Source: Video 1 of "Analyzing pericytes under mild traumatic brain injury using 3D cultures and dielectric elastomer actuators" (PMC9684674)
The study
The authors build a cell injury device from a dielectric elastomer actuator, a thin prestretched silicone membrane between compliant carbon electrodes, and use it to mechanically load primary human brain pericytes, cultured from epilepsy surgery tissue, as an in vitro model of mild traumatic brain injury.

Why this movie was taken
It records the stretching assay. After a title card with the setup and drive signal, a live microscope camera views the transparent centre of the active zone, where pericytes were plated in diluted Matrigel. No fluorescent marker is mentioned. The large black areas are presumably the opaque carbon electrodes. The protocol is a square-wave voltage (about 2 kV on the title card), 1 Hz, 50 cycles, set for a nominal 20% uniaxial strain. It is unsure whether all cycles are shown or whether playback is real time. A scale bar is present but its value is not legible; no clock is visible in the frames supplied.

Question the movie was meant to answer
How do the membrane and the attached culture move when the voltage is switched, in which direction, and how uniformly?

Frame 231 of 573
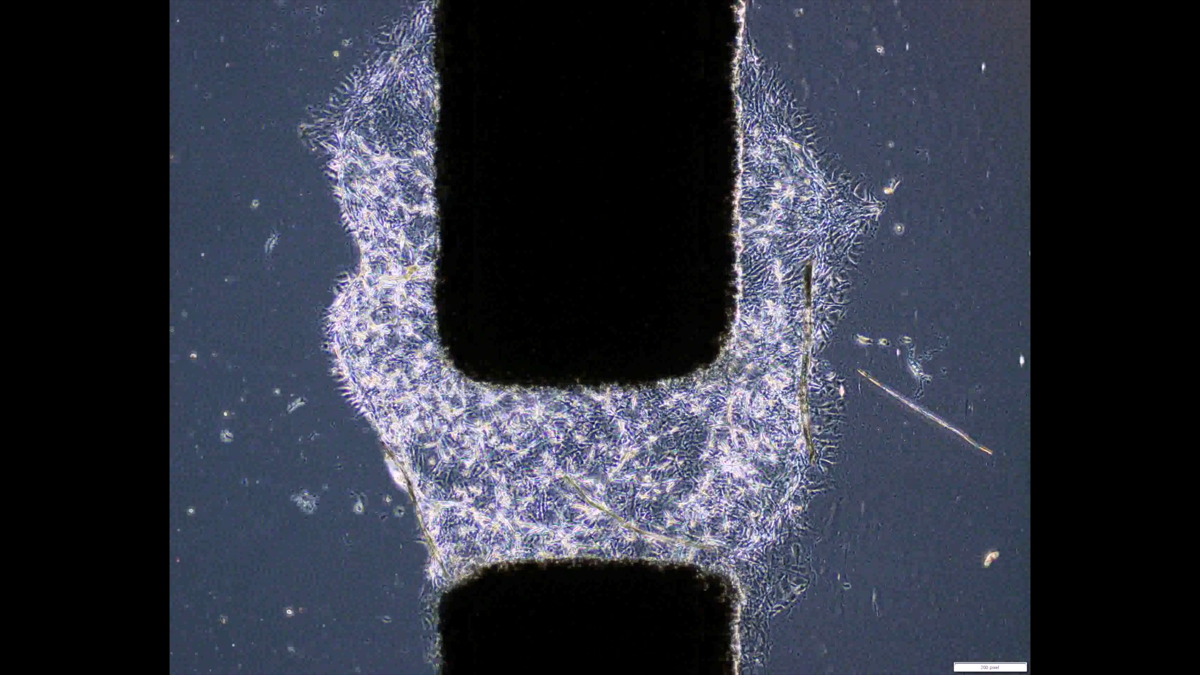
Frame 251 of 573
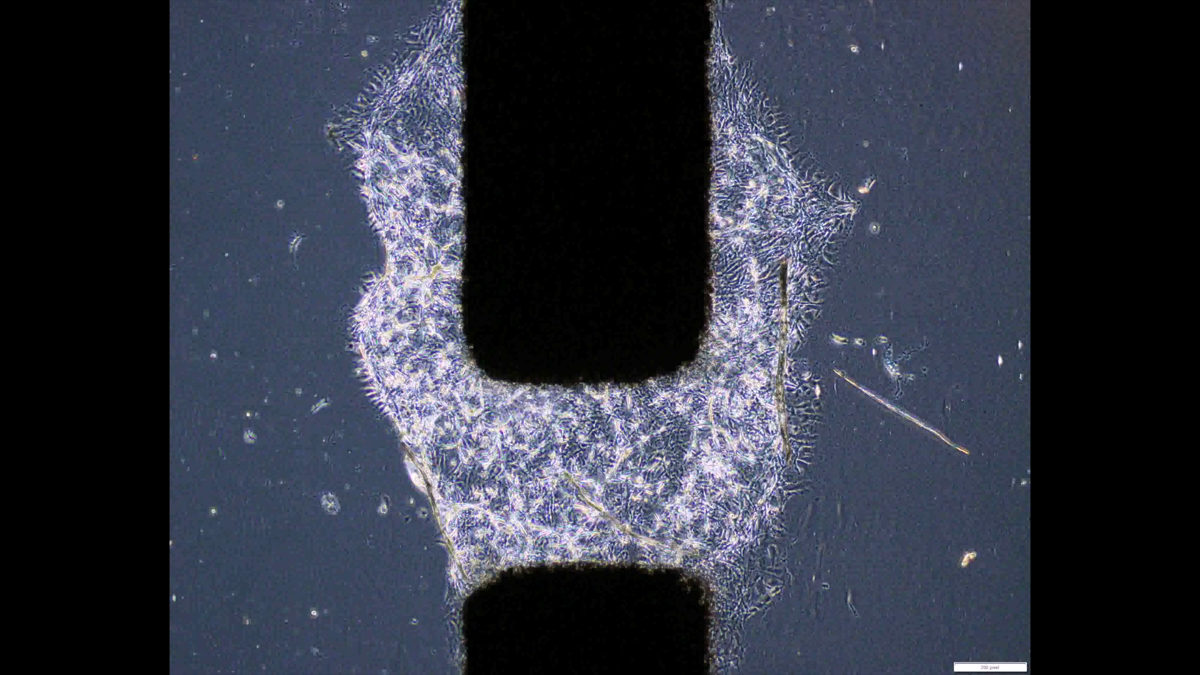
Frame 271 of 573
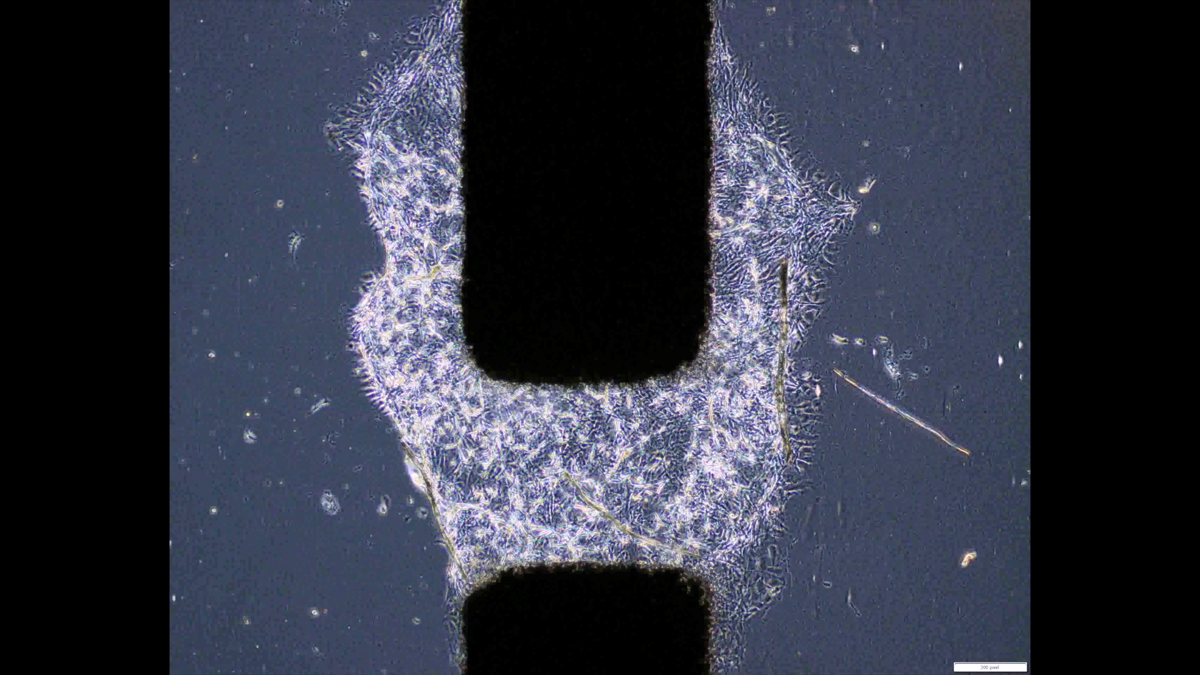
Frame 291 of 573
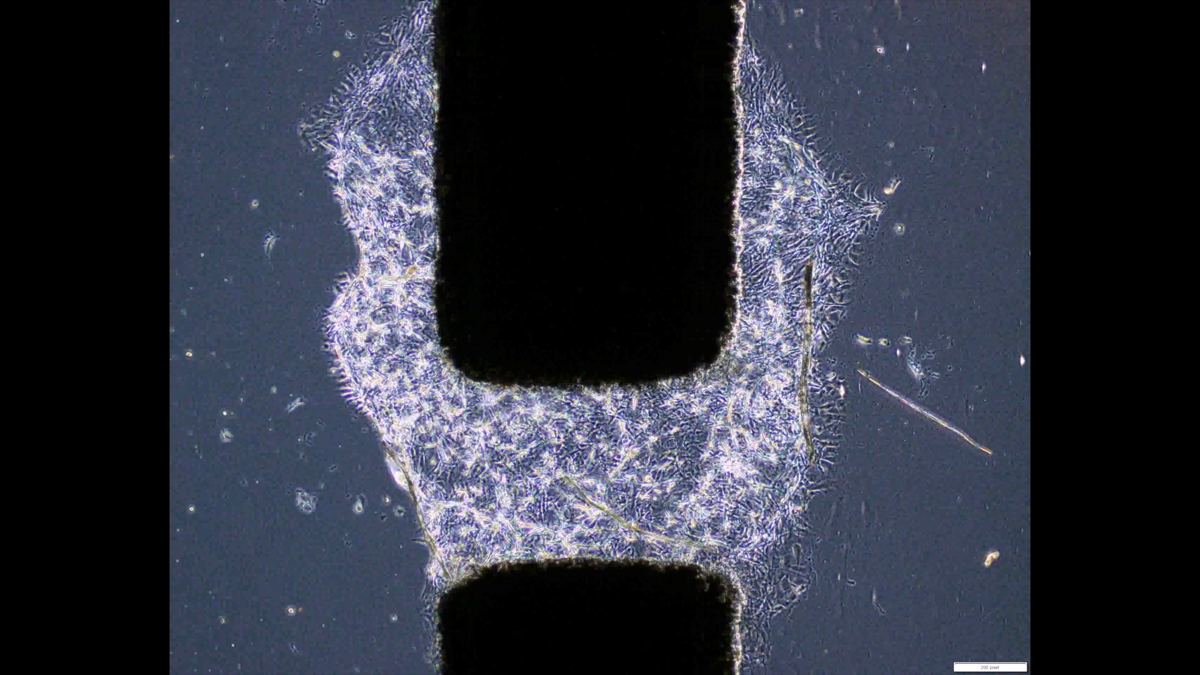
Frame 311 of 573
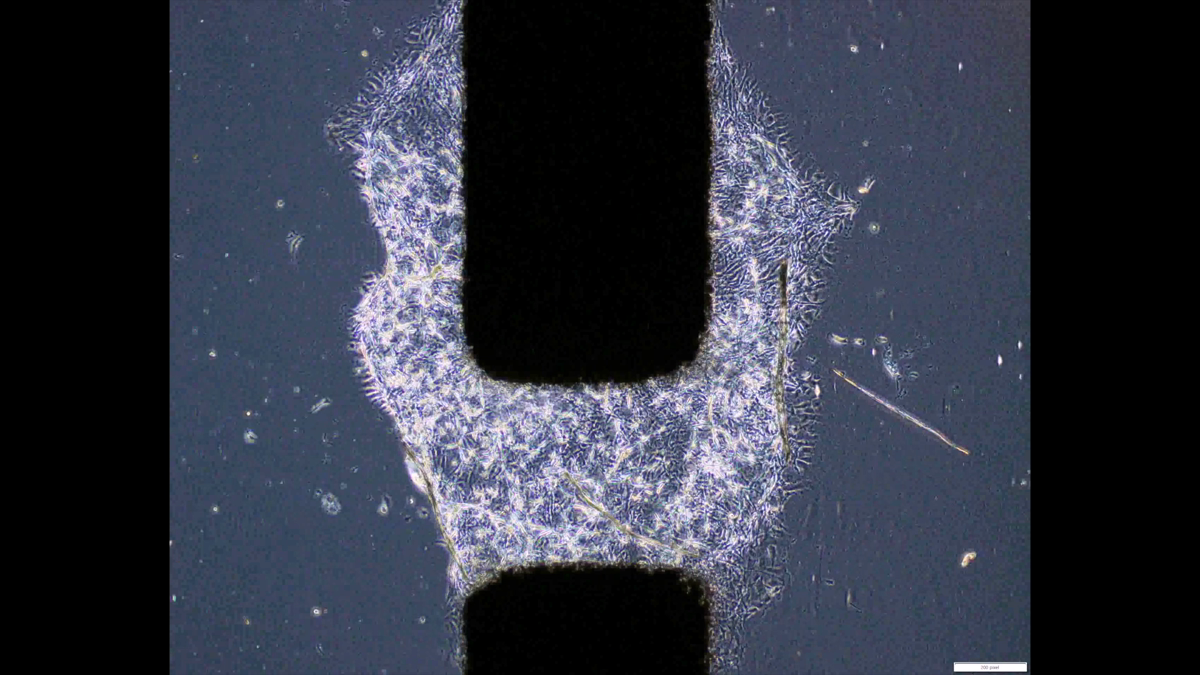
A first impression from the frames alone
One side of the pericyte culture progressively decouples from a membrane that keeps its full stroke. Seen: electrodes widen by about 21-22% in every cycle and bare silicone keeps its stroke. Gap strain stays near 18-19% on the fibre side but falls from about 14-15% to about 10% on the other, where the margin ends about a third of a stroke inward, smoother and with folded or lost spindles. Inference: gel, adhesions or a thick layer yields under repeated load, so the dose to cells changes during the protocol while the actuator calibration does not. Only 15 stretches are visible, so a 50-cycle run could drift further or level off. The background does not mention slip.

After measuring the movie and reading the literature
One side of stretched pericyte layer works loose
In the one culture filmed, where a rubber membrane is pulled repeatedly to mimic mild brain injury, one side of the pericyte-and-gel layer lost its grip over 15 pulls, so strain there fell from about 14% to 9% although the membrane moved as before.

This rests on one culture and 15 of a nominal 50 pulls. There is no replicate, no unstretched control and no depth view, so the loss of coupling is seen but its cause is inferred.

The movie shows pericytes in diluted Matrigel on silicone, pulled sideways 15 times and then left unloaded. The device works throughout: electrodes widen about 20% in 15 of 15 cycles, and debris on bare silicone left of the culture moves about 26 pixels in the first and last pulls.

The left side of the culture stops following. Gel beside the gap that moved 23.3 pixels in the first pull moves 17.6 in the last, and lower down 20.4 becomes 14.3, while right-hand gel does not decline. Gel stroke as a share of silicone stroke falls from 0.96 to 0.73 on the left and stays at 0.97-1.00 on the right. Strain falls from 14.4±0.5% to 9.1±0.6% in the left half of the gap; the right half stays at 17-19%. The tracker passed a null and an imposed-stretch test.

The change lasts. Left gel shifts inward relative to silicone between all 15 successive rests, 6.9 pixels in total, against 1.1 on the right. Projecting spindle cells at that margin fold in or disappear. The main loss spreads upward.

Peeling or slip under load fits best. Corrected for the gel's smaller share of motion, inward movement is faster with voltage on than off in 14 of 15 cycles, 0.0215 against 0.0048 pixels per frame, and near zero on the right. But it does not stop when unloaded: the last off phases and the final hold show drift, up to 0.010 per frame in the hold. Contraction or slow recoil therefore probably contributes. Shear inside the gel is not excluded. The margin at one low row moves outward, and the left side was already less strained in the first visible pull; a fibre, earlier loading or poor initial attachment could explain that.

The paper calls adhesion on silicone delicate and relies on Matrigel. Its Figure 7B, of this culture, shows low strain at the left edge at one unspecified time, while the text states at least 20% in the active zone. Nothing read in text, supplement or Figures 1-5 and 7 describes progressive loosening.

Detachment of stretched cells from silicone is known (PMC12353401), as is cell strain below device strain (PMC6811664). What remains new is a cycle-by-cycle case with internal controls. It matters for dose, because electrode calibration would miss it. A link to variable gene responses is untested.

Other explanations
1. Shear yield inside the gel with bottom cells still attached, about 0.2. For: same load dependence. Against: outermost spindles themselves fold and retreat. Needs a z-scan; not possible here.

2. Active pericyte contraction, or slow elastic recoil, as main driver, about 0.15. For: drift continues unloaded at 0.010 px/frame in the final hold. Against: faster on than off in 14/15 cycles, and one side only. A contribution is likely. Needs an unstretched control or contractility inhibitor; neither available.

3. Focus or parallax, below 0.02. Sharpness stays flat in left gel (62.8 to 62.0), right gel and left silicone; the shift is local and cumulative.

4. Fading or uneven actuation, below 0.02 for the decline. Electrodes and silicone keep their stroke. It may contribute to the left-right difference already present in cycle 1.

5. Tracking or compression artefact, below 0.02. Null and synthetic controls pass; margin outline, tracking and eye agree.

6. Stiff fibre along the lower left margin. It may explain the early left deficit, since the edge along it is already smooth. Untested.

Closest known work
Nearest: PMC12353401 (TissueTractor; passages opened). Stretched HUVEC layers lose contacts, retract and detach from PDMS, preventing tissue strain analysis. Same: detachment on stretched silicone. Different: stepwise stretch of a monolayer, no cycle-by-cycle strain. New here: a measured decline over 15 cycles on one side, with silicone and the opposite side as controls.

PMC6811664 (passages opened): axon strain is 17.75% at 20% chamber strain, attributed to non-rigid attachment. Different: single stretch, no progression.

PMC12454628 (passages opened): upper cell layer receives about 5% of a 10% stretch, rising over 12 h; transfer improves, the opposite trend.

PMC3933569 (passages opened): collagen gel held on all sides but the top strains like its silicone; the intact contrast.

PMC6028580 (passages opened): earlier DEA stretcher; strain from electrode gap, adhesion through matrix proteins.

PMC8347060 (keyword passages only): no slip passage found.

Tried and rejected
Rejected: focus change, fading actuation, whole-field drift (right and upper-left gel hold), tracking bias.

Corrected after re-checking: the claim that gel moves only while voltage is on. With the share correction it is faster on (14/15) but not absent off. The earlier statement about eleven failed tracking points had no measurement behind it and is withdrawn. What a check does show is that mid-gap positions often returned no value, so gap strain was refitted with two methods. They agree on the decline (13.6 to 8.6%; 14.4 to 9.1%). "About half the intended strain" is now stated as measured values.

Ten searches returned no cycle-resolved report of such loosening; that is a limited search.

